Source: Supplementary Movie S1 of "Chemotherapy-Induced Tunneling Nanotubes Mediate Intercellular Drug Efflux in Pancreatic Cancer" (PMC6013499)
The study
The authors examine tunneling nanotubes (TNTs), long, thin (50–1000 nm wide) actin-based protrusions that can connect cells and do not adhere to the substratum. They ask how cultured cancer cells form them when exposed to the chemotherapy drug doxorubicin, and what happens to the drug inside the cells.

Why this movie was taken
It follows the drug in living S2013 cells, a human pancreatic adenocarcinoma line derived from a metastasis, after short-term doxorubicin treatment. Doxorubicin is itself fluorescent, so red shows the drug; no other label is described. The grey image appears to be transmitted light. The dose for this movie, and whether every cell in view was treated directly, are not stated. Cells were given 12 h to settle before wide-field imaging in a stage incubator at 37 °C and 5% CO2. There is a single panel, one frame every 10 min, with a printed clock running from 0 to 290 min. Scale bar 10 µm.

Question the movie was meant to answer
Where is doxorubicin in these cells over about 5 h, do thin connections form between cells, and does the drug's distribution among cells change?

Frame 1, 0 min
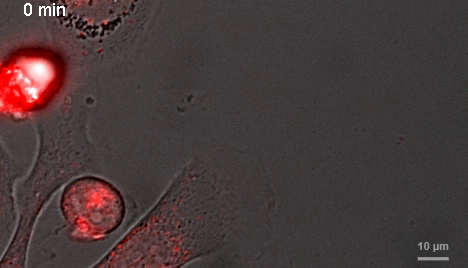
These are pancreatic cancer cells handling doxorubicin, a drug that enters by diffusing across the membrane, intercalates into DNA and poisons topoisomerase II. Because it is a weak base, it is also known from other work to become trapped in acidic lysosomes, and cells can pump it out or shed it in vesicles. Its own fluorescence reports where it is, though imperfectly, since binding to DNA quenches it. The movie asks whether cells extend TNTs, actin-cored bridges suspended above the substratum, and whether drug-laden compartments pass between cells.

At the start the drug is unevenly shared. The flattened, adherent cells hold it as scattered puncta in the cytoplasm, densest in the cell body of the lower cell and sparse in its thin lamella, which fits endosomes or lysosomes, although no organelle marker confirms this. The upper cell carries a few such puncta among dark, probably lipid or vesicular, granules. One rounded cell is intensely loaded, perhaps because it is dying with a leaky membrane, though its thickness also concentrates the light. A smaller rounded cell holds patchy drug; it could be dying, dividing or poorly attached. No thin bridge is discernible yet, and the open ground beside the cells is nearly drug-free.

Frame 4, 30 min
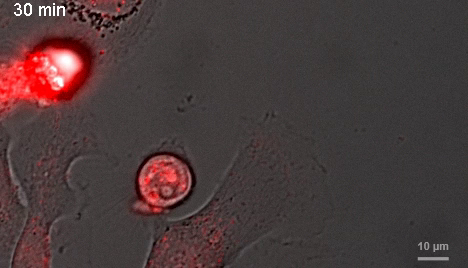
The cells are crawling into the open ground and carrying their doxorubicin with them. The smaller rounded cell starts against the edge of its flattened left neighbour, flattens beside it by 10 min, then pulls free. At 20 min it is oval with ruffled membrane ahead and lies alongside the lower cell; by 30 min it is round again, about 25 µm from its start. Ruffling at the front and a drug-rich tail at the rear suggest polarity, probably actin-driven protrusion with myosin contraction pulling up the back. Such active reshaping argues against my earlier suggestion that this cell is dying. These contacts matter because cells that touch and then migrate apart can draw out membrane bridges [PMC13237313], though none is clear here; faint strands behind the small cell could be retraction fibres, which adhere to the substratum, unlike TNTs.

The lower cell advances its broad, drug-poor lamella while its puncta stay mostly in the cell body, as expected of endosomes or lysosomes held near the nucleus. The intensely loaded cell also shifts forward, bringing a drug-filled trailing region into view; it may be crawling or carried by neighbours, so leakiness remains unproven. No drug transfer is evident.

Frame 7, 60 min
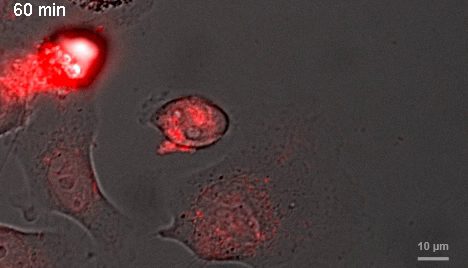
The cells keep migrating, each carrying its own doxorubicin. The small cell travels about 20 µm in 30 min, staying round at first and then elongating into an oval with a drawn-out rear corner by 60 min. Its drug-filled tail follows throughout, probably as a rear adhesion that repeatedly releases and is pulled along by actomyosin contraction. Its drug stays patchy, excluded from one round compartment that could be a vacuole.

The lower cell's body follows its lamella forward, and between 50 and 60 min its rear tapers into a short point, consistent with trailing-edge retraction. This is too broad and short to call a TNT.

Nuclei now in view in this cell and its left neighbour show diffuse signal as well as surrounding puncta, so my earlier emphasis on puncta was incomplete: some drug is probably on DNA, where quenching would hide more, although cell thickness may contribute. The intensely loaded cell advances several micrometres without visibly losing drug, and no bridge or transfer is evident.

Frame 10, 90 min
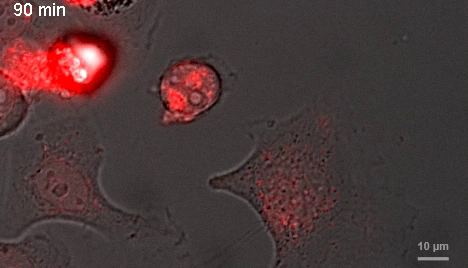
The lower cell goes through a crawling cycle of stretch and release. Its body moves about 20 µm into open ground behind its lamella, while its rear reshapes from the short point into a tail, drawn out to about 30 µm at 80 min. By 90 min most of that tail has collapsed into a blunt spike. Such slow stretching and rapid recoil fits rear adhesions holding until tension, probably from actomyosin, pulls them free. The tail, several micrometres wide, is not a TNT. The drug puncta stay mainly in the cell body.

The left neighbour extends a thin process toward the vacated ground, with spiky tips resembling filopodia or retraction fibres and no clear link to another cell.

The small cell's polarity now looks unstable. At 70 min it draws out a point to within about 5 µm of the lower cell, without visible contact, then withdraws by 80 min and rounds by 90 min, roughly 15 µm away, drug-rich tail trailing. On its opposite side, where a small ruffle sat at 60–80 min, a tiny knob now stands just off the membrane, perhaps left as that ruffle collapsed. The intensely loaded cell barely moves and stays bright. No drug transfer is evident.

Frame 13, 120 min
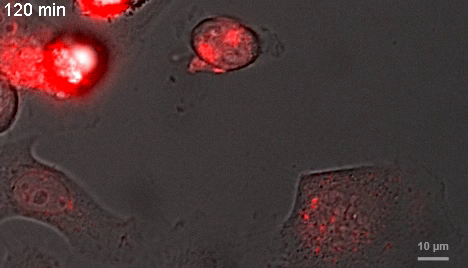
The cells are dispersing. The lower cell and the small cell each travel about 20 µm in diverging directions, widening their gap from about 15 to 40 µm. No bridge spans it, so their close approach left no visible TNT.

The lower cell releases its remaining rear spike by 100 min, then forms a new rear corner, probably as fresh trailing adhesions come under tension. Its drug gathers into fewer, brighter puncta behind the nucleus, perhaps by endosome or lysosome clustering or fusion, though a focus change could contribute.

The small cell regains polarity, with a thin membrane veil ahead and its drug-rich tail behind. The knob on its flank now trails at the end of a short, drug-poor stalk, free-ended and perhaps a retraction fibre; tiny drug-poor remnants stay in its wake.

The left neighbour pulls back several micrometres and its process shortens, so the extension I noted did not persist. A second heavily loaded cell edges into view above, but no drug transfer is evident.

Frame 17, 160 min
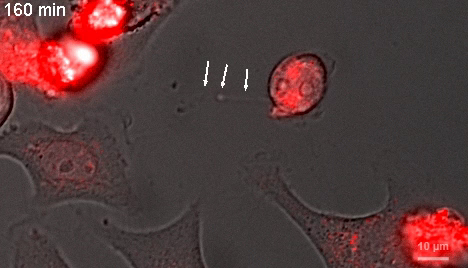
The small cell is now trailing a thin, straight protrusion that behaves more like a TNT than the retraction fibre I suggested. Its stalk lengthens from about 5 to 15 µm, and its knob travels about 20 µm with the cell while the remnants on the substratum stay in place. A firmly anchored fibre would keep its tip fixed; this one is probably suspended or only loosely held, with an actin core likely but unlabelled. At 140 and 150 min two fine strands run from different points on the cell's rear and meet at the knob; by 160 min only one is seen, so they may have merged or one may have let go. The cell body outruns the tip, so towing could account for some lengthening. The knob shows a weak drug signal, clearest at 150 min, and any thread beyond it, where the authors' arrows continue, is too faint to establish a connection.

The small cell spreads behind a ruffling veil, then rounds by 160 min, keeping its drug-rich tail. The lower cell draws out a tapered process with a ruffled tip, probably changing polarity. A heavily loaded cell arrives beside it, but no drug transfer is evident.

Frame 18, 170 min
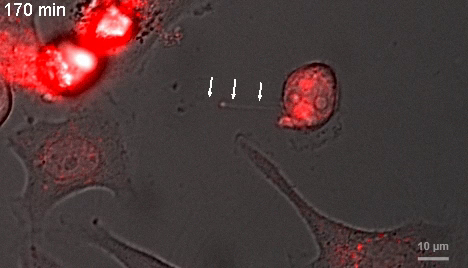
The small cell is stretching its TNT-like protrusion against a tip that now stays behind. Its body moves about 5 µm away behind a ruffling veil, while the knob shifts only 2–3 µm, mostly sideways, so the stalk grows from about 15 to nearly 20 µm. Body movement therefore explains most of this lengthening, which weakens the case for active tip growth. The sideways swing still suits a suspended thread, though its tip may be loosely tethered. The knob shows a clearer trace of drug, which may have been carried along or have been there before. No connection beyond it is clear.

The lower cell extends its process about 10 µm toward the small cell while its body draws back, but the process is several micrometres wide and still falls short of contact. The heavily loaded cell beside it has left view within 10 min, so it was probably loosely attached or drifting. The lower cell keeps scattered puncta without obvious drug gain.

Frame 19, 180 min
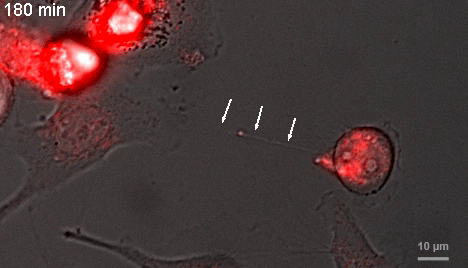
The small cell is both towing and stretching its TNT-like protrusion as it crawls away. Since the previous image its body has moved about 26 µm while the knob followed by about 12 µm, so the stalk lengthens from nearly 20 to about 26 µm and swings to align with the cell's drug-rich tail. The image stamped 180 min recurs unchanged under the 200 min stamp, where the cells' positions fit, so these shifts probably took about 30 min, near this cell's usual pace, rather than one 10 min dash. Nearby remnants barely move, so any tether I suspected at 170 min was weak or has released. The taut thread is probably suspended, and pulling can account for its growth without tip extension. A faint drug trace stays in the knob, with little along the stalk and no clear link beyond it.

The lower cell has withdrawn its long process and now raises a ruffled front within several micrometres of the small cell. A fan of fine strands spreading from its retracted side is probably retraction fibres. Neither this approach nor another cell's roughly 10 µm process extension, ending in a dark tip, produces a clear bridge or drug transfer. The heavily loaded cells stay bright.

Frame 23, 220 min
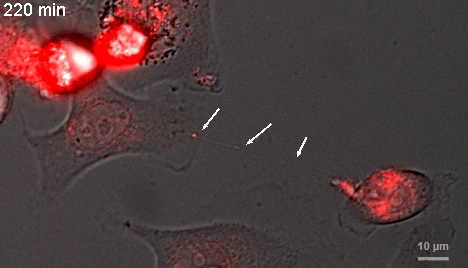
The small cell's suspended thread now seems to reach the left neighbour, flattened beside the heavily loaded pair, making this the best candidate TNT so far. The small cell crawls 7–10 µm every 10 min, and the thread lengthens to almost 30 µm by 210 min. At that time a fainter strand continues about 8 µm beyond the knob toward the neighbour, so the knob probably sits along a thread rather than at its end. By 220 min a doxorubicin-positive knob lies about 17 µm back, at the neighbour's advancing lamella, so towing alone cannot explain the change. The knob may have slid along the thread as a drug-carrying bulge, or the thread may have snapped and recoiled. Breakage fits slightly better: about 15 µm of strand is clear near the neighbour, ending in a small bead, and about 10 µm remains by the small cell's tail, together close to the earlier thread, while part of the gap between, about 48 µm overall, shows no strand. A strand out of focus there cannot be excluded.

The knob's drug signal is about three times stronger than at 210 min, from focus or from drug moving into it. The neighbour's lamella held no comparable punctum earlier, which favours arrival from outside, but delivery into its cytoplasm is not shown.

The small cell elongates behind its ruffled veil and keeps most of its drug. The lower cell is slipping out of view as the cell with the dark-tipped process moves in from below.

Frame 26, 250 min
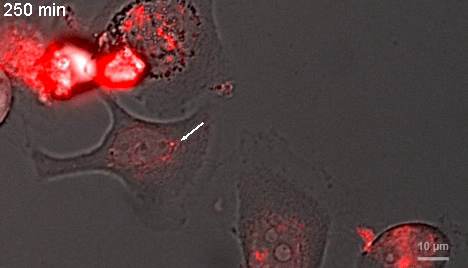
The flattened neighbour draws the drug-positive dot inward, making uptake the likely outcome. The dot sits at the thread's end near the lamella at 220 min, about 20 µm from the nucleus. By 230 min it lies 6–7 µm away, and by 240 min almost at the nuclear edge, where it stays beside other puncta as the cell advances. Nuclear movement closes part of the gap, but the dot itself shifts about 9 µm rearward in the first 10 min. This suits a vesicle carried along microtubules, probably by dynein, or rearward actin flow. It is now the brightest punctum in this cell, four to five times stronger than the knob at 210 min, so either the knob was out of focus before or its drug has been concentrated. Wide-field imaging cannot exclude a remnant riding on the cell's surface, or one of its own endosomes.

The thread is no longer visible across the gap by 230 min, with only a faint strand near the small cell's tail, so its origin there remains unproven. The small cell crawls off with most of its drug, its tail shortening. The lower cell has left view; the cell that carried the dark-tipped process, newly arrived from below, retracts that drawn-out rear and moves into the gap.

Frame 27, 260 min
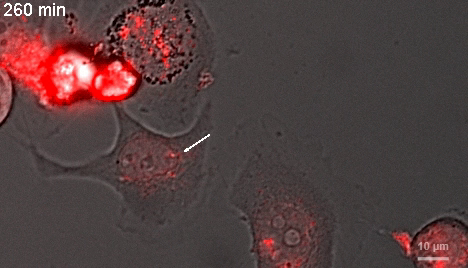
The neighbour now holds the drug-positive dot at its nuclear edge rather than carrying it further. The dot advances about 3 µm, much as the nucleus does, and sits among other puncta as a slightly dimmer, less distinct spot. Travelling with the cell's own perinuclear compartments fits an internal vesicle in the endosome or lysosome pool, making a surface remnant less likely but not excluding it. The dimming could be focus, so drug release is not shown, and the nucleus gains no obvious signal. One dot also adds little to the drug this cell already held.

The neighbour thins its rear arm while its front advances, consistent with contraction drawing in the trailing side. The newly arrived cell moves its nucleus about 5 µm, and its lamella narrows the gap to this neighbour to roughly 6 µm, without a visible bridge. The small cell crawls about 10 µm farther, rounded, still towing its drug-rich tail with only a short, faint strand behind it. The heavily loaded cells keep their drug.

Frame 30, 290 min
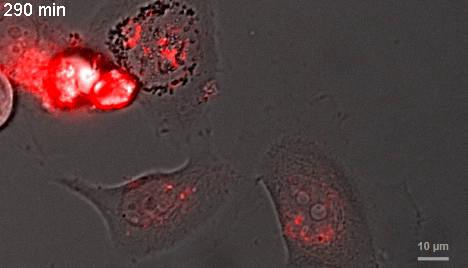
The flattened neighbour lets go of its rear contacts and moves away from the heavily loaded pair. Its arm beside that pair narrows at 270 min, is a free stub at 280 min and is absorbed by 290 min, and the nucleus travels about 15 µm. This fits adhesions failing under actomyosin tension. It keeps one tapered rear arm and spreads a lamella toward the newly arrived cell, stopping roughly 7 µm short with no visible bridge.

The drug-positive dot can be followed, with the authors' arrow, at the nuclear edge through 280 min, and is probably the brighter of the sharp puncta there at 290 min, so the earlier dimming was probably focus. It travels with the cell's other puncta, supporting an internal vesicle pool, although once among them its identity is less certain. No spread of drug into the nucleus is evident.

The small cell leaves view by 290 min, its link to the neighbour unproven. The newly arrived cell advances about 12 µm behind a broad ruffling lamella. The upper cell keeps the coarse drug clumps it already had at 260 min, rearranging them without clear growth. Overall, most drug stays where it began; at most a speck changed cells.

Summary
These pancreatic cancer cells hold unequal doxorubicin loads and carry them while crawling. Flattened cells keep the drug in cytoplasmic puncta, probably endosomes or lysosomes, with diffuse signal over nuclei that may be DNA-bound drug. The small rounded cell holds patchy drug and a drug-rich tail; two neighbouring cells are intensely loaded.

Over the first 90 min, cells advance lamellae and release their rears, consistent with actin protrusion and actomyosin contraction. The small cell leaves the edge of its left neighbour by 20 min and comes within about 5 µm of the lower cell at 70 min, leaving no clear bridge either time. A knob appears on its flank at 90 min, and the stalk behind it lengthens to nearly 20 µm by 170 min and almost 30 µm by 210 min, largely because the body outruns the knob. At 210 min a fainter strand continues beyond the knob toward the left neighbour. At 220 min the drug-positive knob lies at that neighbour's lamella on a strand that fades in mid-gap. The dot moves to the nuclear edge by 240 min, while the thread disappears by 230 min. The lower cell leaves view around 220 min and another cell crawls into the gap. By 290 min the small cell has left view, and the remaining cells keep most of their drug.

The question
The movie answers partly. Drug location is clear at the level of whole cells and puncta (0, 90, 290 min), but no marker identifies the compartments and DNA quenching can hide nuclear drug. Thin TNT-like protrusions do form (120–220 min), and 170 and 210 min show one clearly. A complete bridge is not proven, because at 220 min part of the gap shows no strand; the thread may have just broken. Transfer of one drug-positive dot is plausible from 220–240 min, since no comparable punctum was in the neighbour's lamella beforehand. Yet the dot is several times brighter than the knob had been, and it could still be an endosome of the neighbour or a surface remnant. Bulk distribution does not visibly even out. The image stamped 180 min is the same as the 200 min image, so nothing can be timed to 180 min.

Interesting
First, the small cell moves roughly 100 µm net in 220 min, often rounded, despite its drug load. Motility may survive short exposure, or rounding may favour weakly adherent, contractile movement. The movement is certain, its mode is not; compare untreated cells and inhibit ROCK or myosin II.

Second, the thread grows mainly as its cell crawls away from the tip. TNTs are known to arise either by filopodium-like extension or from bridges left between cells that touch and migrate apart [PMC13237313]. Migration clearly lengthens this one, and its cell did touch the later recipient at 0–10 min, but no strand can be followed from that contact. I am moderately confident for 120–210 min; label actin and membrane, image in three dimensions, and slow migration or block actin assembly separately.

Third, the granular upper cell shows coarse drug clumps once it is largely in view, by 250 min, while touching an intensely loaded cell. It may hold its own drug in fused lysosomes, or have taken up drug or debris by contact. Confidence is low, given glare and the changing view, and the clumps do not clearly grow from 260 to 290 min; use LysoTracker, mix treated with labelled untreated cells, and block endocytosis.

